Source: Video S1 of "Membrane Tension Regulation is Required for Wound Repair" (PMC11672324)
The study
The authors use a two-photon laser to injure the plasma membrane of single cultured human umbilical vein endothelial cells (HUVEC), film the repair, and ask what membrane trafficking and membrane tension do in it.

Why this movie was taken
It is part of the basic description of endocytosis markers in wounded cells, with no drug or knockdown. Cells express EGFP-Amphiphysin-1 (green), a protein associated with late stages of clathrin-mediated endocytosis; the authors read bright green spots as endocytic events. The buffer contains FM4-64 (magenta), a membrane-impermeable dye that weakly labels the outer membrane and brightens when it enters an injured cell and binds internal lipids. Single panel, confocal. The yellow circle and red triangle mark the wound site; white arrows were added by the authors. Two frames precede the wound at t = 0; the stated interval is 1.56 s, and the printed clock (min:s) runs from -00:02 to 02:24. Scale bar 10 µm.

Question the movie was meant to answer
Does the distribution of Amphiphysin-1 change after a laser wound and, if so, when and where, relative to the FM4-64 signal?

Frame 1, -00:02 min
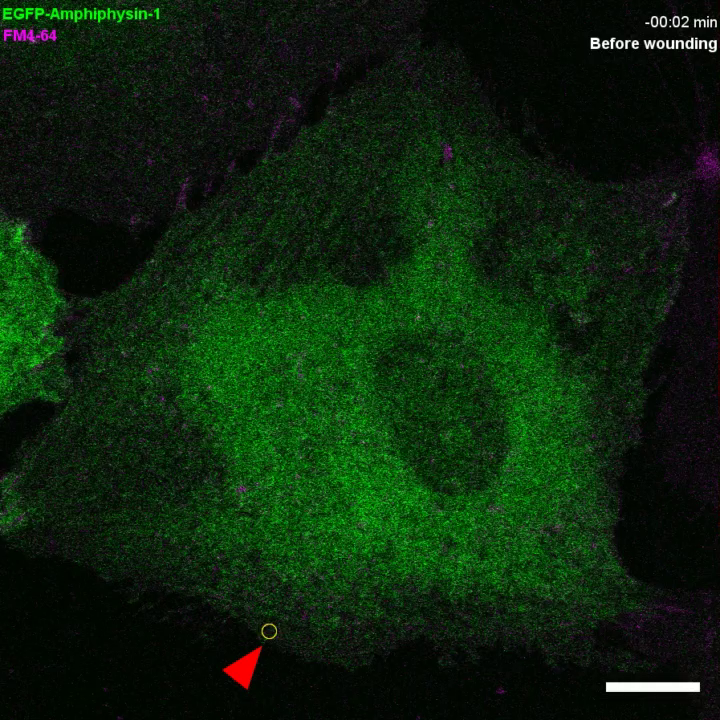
This endothelial cell is enclosed by a plasma membrane that keeps millimolar external calcium out of its cytosol, and it normally adjusts its surface area and tension by balancing exocytosis against endocytosis. Amphiphysin-1 serves the late endocytic step: in other systems its N-BAR domain binds the curved neck of a clathrin-coated pit and helps bring in dynamin for scission, while unbound protein waits in the cytosol. A laser hole will let in calcium and FM4-64, and repair may add or slacken membrane, so the experiment asks whether Amphiphysin-1 then moves onto membrane, and where and when.

At present the cell is intact and the EGFP-Amphiphysin-1 pool is mostly soluble. It fills the cytoplasm diffusely, strongest around the nucleus, probably because the cell is thickest there, and weaker in the nucleus and thin margins. No clear array of bright Amphiphysin-1 spots stands out, so few late endocytic events are detectable in this plane, though small or brief ones could be lost in the noise. FM4-64 marks only faint edges and scattered puncta, probably dye already taken up by endocytosis, and shows no internal flood. The chosen wound site lies at the thin cell margin, far from the nucleus, and looks no different from the margin around it.

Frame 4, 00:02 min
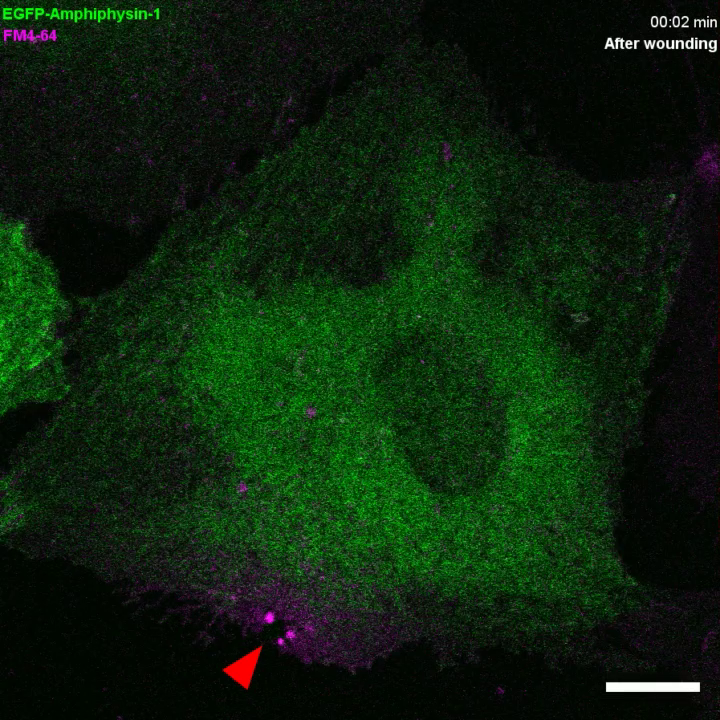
The laser has opened the plasma membrane at the cell margin, and FM4-64 is entering through the breach. By the first frame after the wound, dye already lights the surrounding margin, and a second later the haze is stronger and reaches a little further inward and along the edge, so the hole is probably still passing dye. The dye stays local probably because internal membranes, such as ER, capture it as it enters. Calcium should be entering by the same route, but nothing here reports it.

Three intense FM4-64 spots border a small gap lacking both signals, which probably marks destroyed or bleached cortex. The spots may be damaged, clumped membrane or early repair vesicles; their appearance within about a second and their fixed positions favour direct damage, without proving it.

EGFP-Amphiphysin-1 remains diffuse, with no new spots at the wound or elsewhere. Dye entry therefore precedes any detectable recruitment, and the injury itself does not instantly pull Amphiphysin-1 onto membrane.

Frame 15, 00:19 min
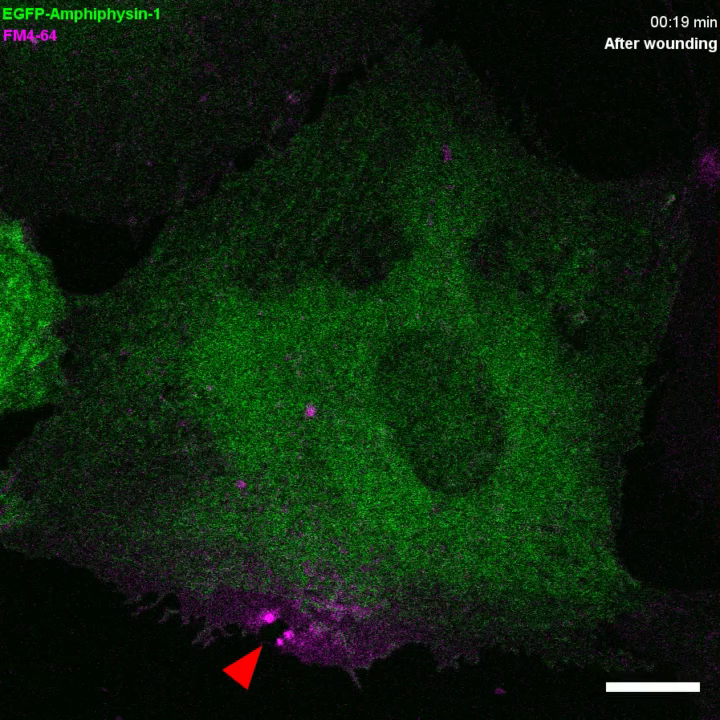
The wounded margin keeps loading with FM4-64 and at the same time loses its cytosolic Amphiphysin-1. Dye brightens mostly over the first ten seconds or so, spreading along the margin and a few micrometres inward, then changes more slowly. The hole may be narrowing, or nearby membranes approaching saturation. Dye-positive streaks and mesh just inside the wound are probably ER or mitochondria.

From about 5 s a zone depleted of EGFP-Amphiphysin-1 widens around the hole, and by 19 s a sharp step separates it from the remaining cytoplasm, with a few EGFP islands stranded inside. Beside the wound the signal falls by about 40%. Cytoplasm is probably withdrawing or being squeezed from the margin, leaving thin, dye-labelled membrane. The whole cell loses about a tenth of its EGFP, mostly in the first 10 s, while a neighbour keeps its own, so some protein may also leak out.

The largest intense spot doubles to about 2 µm² without leaving its place, so damaged membrane there seems to gather more membrane or dye. No Amphiphysin-1 puncta form: nearly 20 s of injury has not triggered detectable late-stage endocytosis.

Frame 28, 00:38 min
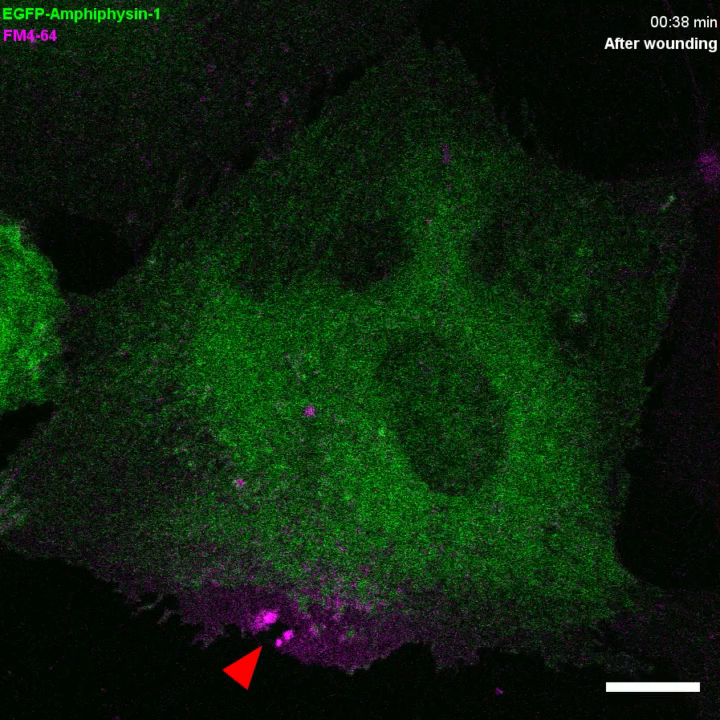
The injured margin goes on reorganising, and the first sparse Amphiphysin-1 clusters appear well away from it. FM4-64 brightens only slightly and creeps a little further inward than at 19 s, consistent with a closing hole or saturated membranes; in the same cell type and assay, membrane integrity returned within about 30 s [PMC10161044]. The dye-labelled streaks turn coarse and patchy, perhaps because ER or mitochondria fragment, though neither is labelled here.

The zone emptied of EGFP-Amphiphysin-1 extends roughly another micrometre inward. The EGFP patches within it are the islands stranded earlier, now rounder and brighter, so they are probably trapped cytosol between swollen organelles rather than protein gathering on membrane. The largest intense spot keeps swelling, to nearly 4 µm².

From about 33 s a few EGFP-Amphiphysin-1 puncta form in the thin cytoplasm flanking the perinuclear region, some beside a dye-positive spot, and several hold their place to 38 s. A brighter focus beside the nucleus peaks at about the same time. Recruitment may be starting at a low level, 15 µm or more from the wound and half a minute after dye entry.

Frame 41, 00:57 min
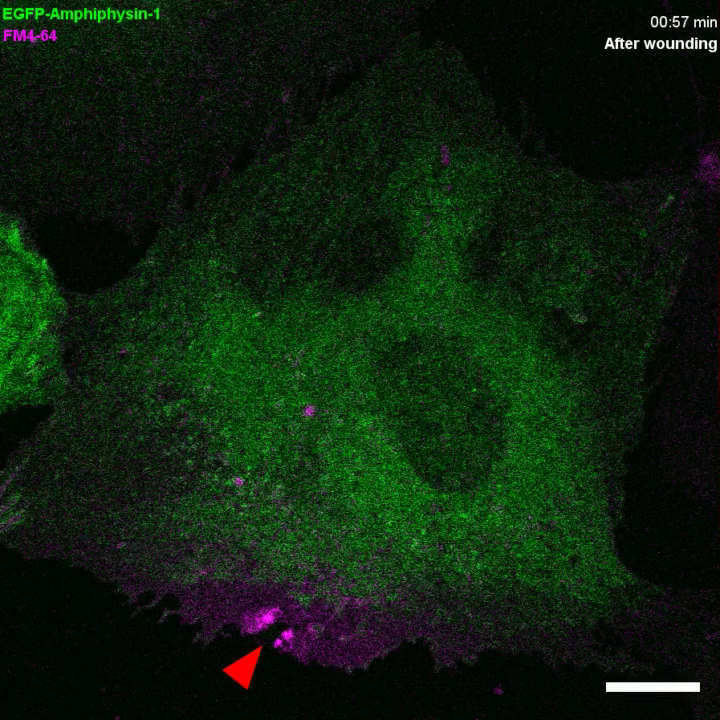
Almost a minute after injury, the cell has no strong wave of late-stage endocytosis, but low-level Amphiphysin-1 recruitment continues. The focus beside the nucleus fades by about 45 s and may have been one brief event. In the thin cytoplasm flanking the perinuclear region, however, several puncta that appeared before 38 s are still in place or return at the same sites, and others join them toward 57 s. Such persistence argues against noise, although clusters on existing endosomes would look the same. The EGFP islands stranded in the wounded margin shrink, as expected for trapped cytosol.

The FM4-64 label creeps inward over about a fifth more area, while from about 49 s the heavily labelled margin begins to dim. Total dye in the cell rises only a few percent. Net entry is therefore nearly over, probably because the hole has sealed, and dye already inside may be redistributing; bleaching could add to the dimming.

The largest intense spot opens into a loop from about 41 s, then becomes irregular and reaches about 5 µm². It is therefore probably membrane being remodelled, swelling or fusing rather than inert debris. No Amphiphysin-1 visibly gathers on it.

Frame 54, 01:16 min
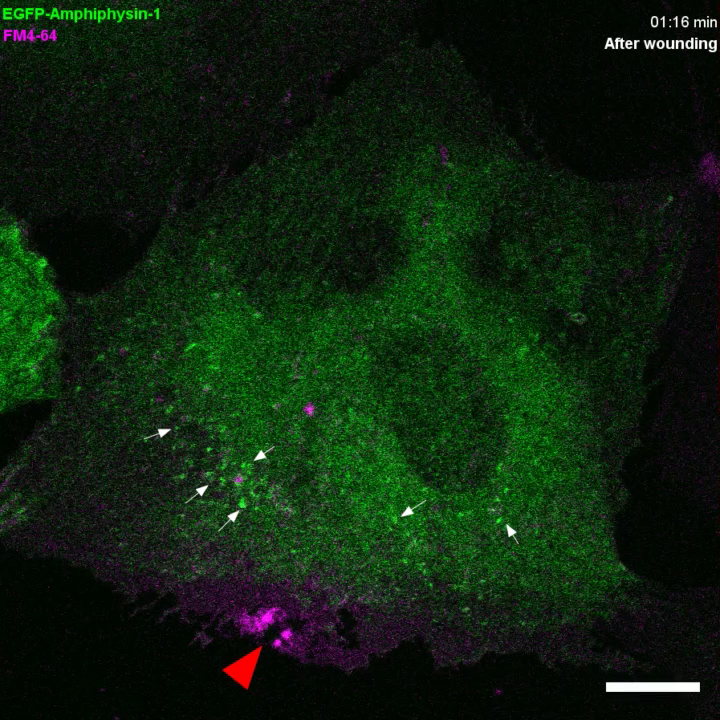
The cell now moves much more Amphiphysin-1 onto discrete membrane sites, about a minute after injury and once net dye entry has nearly stopped. The few earlier puncta become a wave from about 01:00 to 01:03: between 12 and 20 µm from the wound their number more than triples by 01:16, while beyond 45 µm it does not rise. Several persist for many seconds, unlike flicker. Most of the pool remains diffuse.

The clearest cluster lies about 17 µm inward. Weaker puncta also appear by about 01:07 in a short row at the dye zone's inner edge and in the labelled margin farther along from the wound, so interior and margin respond within seconds of each other. None sits on the damaged membrane. This favours a delayed, regional response over local patching. Calcium, or membrane added or slackened by repair exocytosis, could promote it, but neither is measured. By 01:13 a rod about 32 µm from the wound also carries Amphiphysin-1, probably a coated tubule or aligned pits, so not every signal is a single pit.

The labelled margin dims further and dark gaps open beside the wound, probably from local retraction or swelling dye-free compartments.

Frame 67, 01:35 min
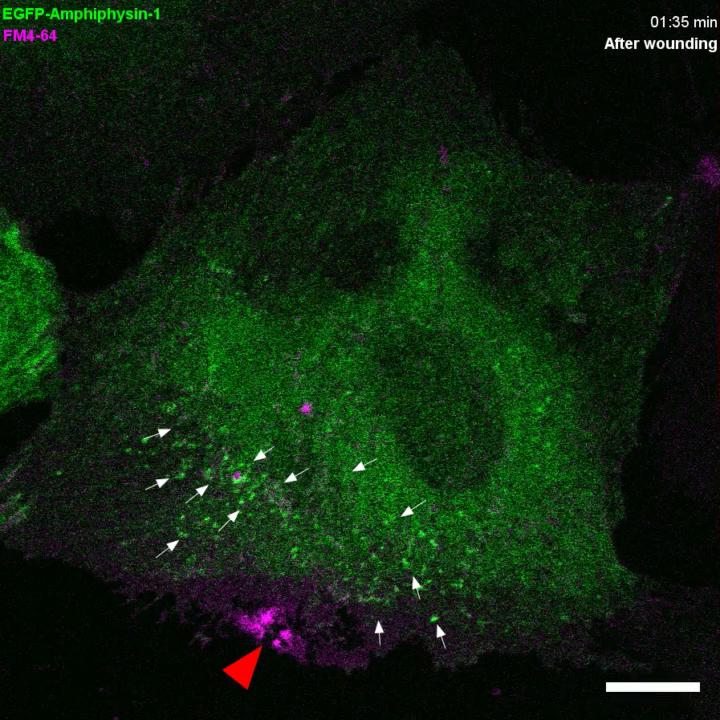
The cell is extending Amphiphysin-1 recruitment from a patch beside the nucleus to much of the cytoplasm on its wounded side. Puncta more than double within 12 µm of the wound and increase by about half between 12 and 20 µm, so the response now fills in toward the hole. The row at the dye zone's inner edge and the punctum in the labelled margin, both faint at 01:16, brighten strongly by 01:35. None sits on the wound itself, so recruitment still does not look like direct patching. Interior and margin sites began almost together and brighten in parallel, which fits a shared trigger better than a front spreading steadily inward from the hole.

Some sites turn over: a spot beside the nucleus lasts roughly 10 s, and a bright one in the first cluster fades while neighbours persist. Brief sites fit late clathrin-mediated endocytosis, where Amphiphysin-1 is shed soon after scission [PMC3062526]; the sites that persist need repeated budding, stalled necks or Amphiphysin-1 on an endosome. The distant rod fades. Gaps in the margin beside the wound widen and its FM4-64 dims slightly, suggesting continuing retraction or swelling without renewed dye entry.

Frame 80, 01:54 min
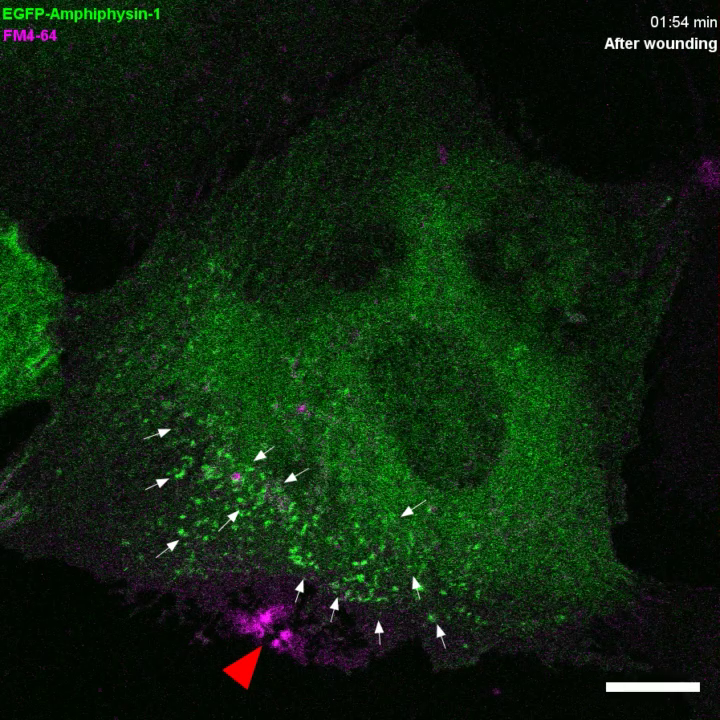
The cell is now recruiting Amphiphysin-1 in force, almost two minutes after injury. Puncta multiply and brighten, most clearly between about 01:41 and 01:51, and fill a dense band below the nucleus and just inside the FM4-64-labelled margin, joining the earlier cluster. The far side of the cell stays mostly diffuse, so the response is biased toward the wound. Yet the nearest strong cluster lies about 8 µm from the hole and none sits on the damaged membrane. This fits broad retrieval of membrane, probably surplus left by repair exocytosis or slackened by falling tension, better than excision of the hole itself.

Some sites below the nucleus peak near 01:48 and fade by 01:54, whereas the row at the margin's inner edge keeps almost the same sites throughout, now for more than 45 s. Single late endocytic events are expected to lose Amphiphysin-1 sooner, so this edge may be a hot spot of repeated budding or a line of coated tubules. Several other signals are elongated or curved, so not every one need be a single event. Margin FM4-64 dims slightly, so recruitment rises without matching dye entry.

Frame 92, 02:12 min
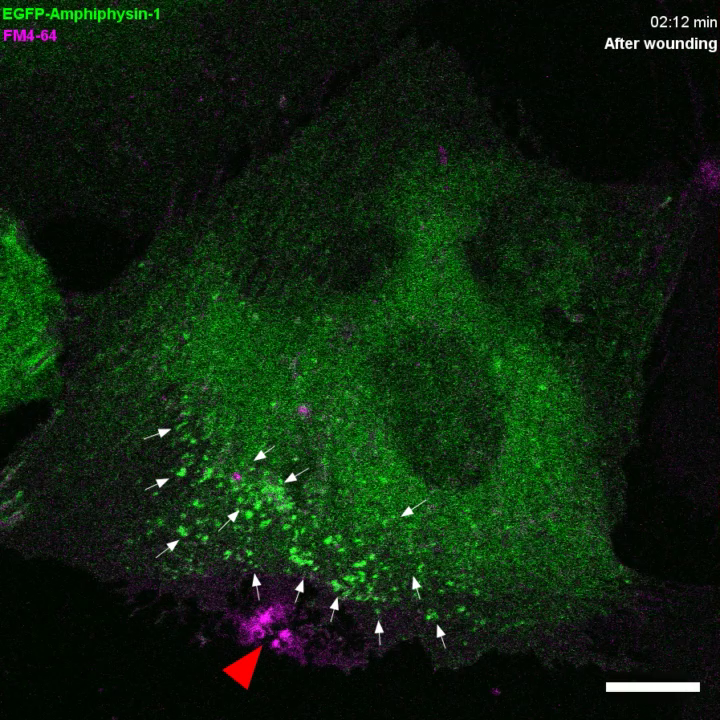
The cell now sustains Amphiphysin-1 recruitment and concentrates more of it into existing assemblies. The number of sites on the wounded side levels off, while the membrane they cover grows by about a fifth, and those between nucleus and wound become coarser and brighter. New sites also form closer to the injury: the nearest strong ones now lie about 4 µm from the hole, at the inner edge of the zone that lost its cytosolic Amphiphysin-1. The curved cluster there lasts the whole 18 s. A steady number of sites means that loss is balanced by new recruitment; the long-lived clusters suggest repeated budding at a hot spot, stalled necks or Amphiphysin-1-coated tubules, which this resolution cannot separate.

In the first cluster, a patch already faintly dye-positive at 01:54 gains strong EGFP-Amphiphysin-1 from about 02:03 and keeps it. The protein is therefore probably loading onto a pre-existing membrane patch, either a folded surface region or an endosome.

The FM4-64 zone and the wound membrane barely change, and no Amphiphysin-1 gathers there, further supporting membrane retrieval around the injury over removal of the hole itself.

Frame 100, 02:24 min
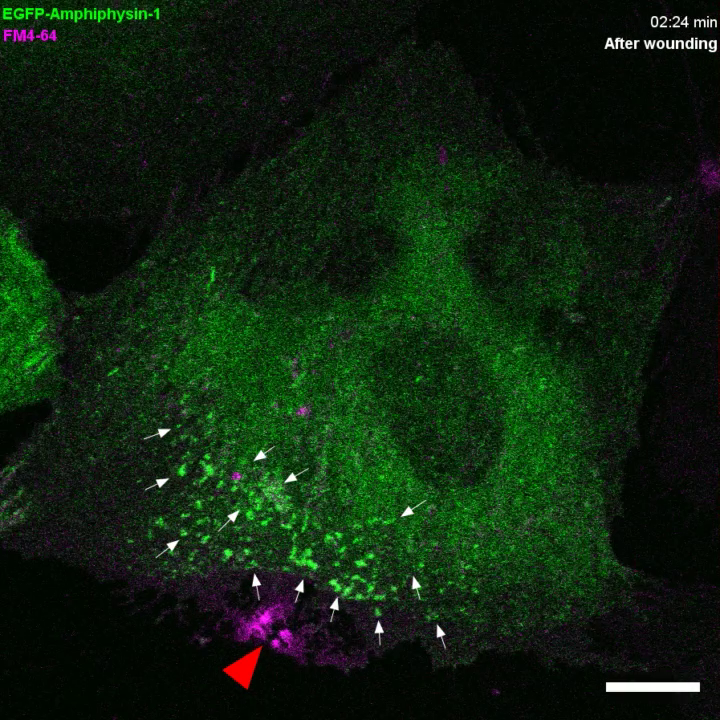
The wounded cell keeps Amphiphysin-1 on membrane, and more of its assemblies become linear. From about 02:18 the curved cluster at the inner edge of the dye zone sends a thin extension a few micrometres toward the cell interior. By 02:22 a short row forms below the nucleus, and a rod appears nearly 40 µm from the wound, recalling the one at 01:13. Round pits alone do not explain these shapes. N-BAR proteins of this family form membrane tubes in other systems [PMC4614383], so they are probably coated tubules, perhaps favoured by slack membrane or overexpression, though aligned pits remain possible.

The dye-positive patch in the first cluster holds its EGFP to the end, so loading there is stable for at least 20 s, longer than expected of one scission event. A long-lived punctum in the labelled margin, by contrast, weakens.

FM4-64 barely changes, and the wound stays free of Amphiphysin-1. Recruitment therefore began sparsely about half a minute after dye entry and strongly at about a minute, biased toward but not onto the wound. This fits compensatory membrane retrieval, although neither cargo uptake nor tension was measured here.

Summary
An endothelial cell must reseal a plasma membrane hole and then restore its surface area and tension. Before wounding, EGFP-Amphiphysin-1 was mostly diffuse, with no clear array of endocytic sites. By 00:02, FM4-64 was entering at the wounded margin and staining nearby membranes. The margin loaded mainly during the first 10 to 20 s; fainter label crept inward until about 01:16, while total dye levelled off by about 50 to 60 s and the margin then dimmed by about a third, consistent with a sealed hole. Within 20 s the margin also lost much of its cytosolic Amphiphysin-1 behind a sharp boundary. A few Amphiphysin-1 puncta appeared from about 00:33 in thin cytoplasm 15 µm or more from the wound. They became a wave from about 01:00 to 01:03, in the interior and, within seconds, at the dye zone's inner edge, and formed a dense, wound-biased band by 01:54. Some sites lasted about 10 s, as expected of late clathrin-mediated endocytosis; others persisted for more than a minute. Site number then levelled off while assemblies coarsened. Rods appeared from 01:13 and more linear forms by 02:24, probably coated tubules or aligned pits. The damaged membrane gained no visible Amphiphysin-1. The cell is probably retrieving surplus or slackened membrane after injury, but exocytosis, tension and cargo uptake were not measured.

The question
Yes, Amphiphysin-1 redistributes from a diffuse pool to discrete sites. The movie answers when and where clearly for this one cell. At 00:02 and 00:19, FM4-64 enters without puncta, and Amphiphysin-1 is only cleared from the wounded margin. Sparse sites at about 00:33 to 00:38 persist at low number. Strong recruitment begins at about 01:00 to 01:03 and is obvious at 01:16, so it lags dye entry by about a minute and follows the end of most net entry. At 01:54 and 02:24 the sites crowd the wounded side inward of the strongest FM4-64 zone, the nearest strong ones about 4 µm from the hole; beyond 45 µm their number does not rise. The movie only partly shows that wounding causes this or that each spot is endocytosis, because it has no unwounded control or uptake assay.

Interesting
First, the Amphiphysin-1 band ends abruptly at the inner edge of the dye zone, where diffuse EGFP was cleared progressively within the first 20 s. In a companion movie of another wounded cell, Amphiphysin-1 likewise leaves the margin at once while surface transferrin receptor stays, so the membrane remains but its cytosol has probably withdrawn. I am sure of the boundary, fairly sure it is not simple bleaching by the laser because it widens over seconds, and unsure of its cause. Soluble mCherry, an actin marker and FRAP across the boundary would test this.

Second, some assemblies are elongated, including rods about 32 µm from the wound at 01:13 and nearly 40 µm from it at 02:24, and a row at the dye zone's edge keeps its sites for over a minute. This may be membrane tubulation where tension is low, stalled scission or overexpression. I am moderately sure of the shapes. Endogenous tagging, super-resolution and a tension probe, with clathrin and dynamin co-imaging, could separate tubules from aligned pits.

Third, an intense FM4-64 spot beside the hole grows about sixfold in area, opening into a loop from about 00:41, and gaps widen in the nearby margin from about 01:03. Damaged membrane may be swelling or fusing while the margin retracts. I am fairly sure it remodels, unsure how. Lysosome and ER markers, volume imaging and correlative electron microscopy would help.

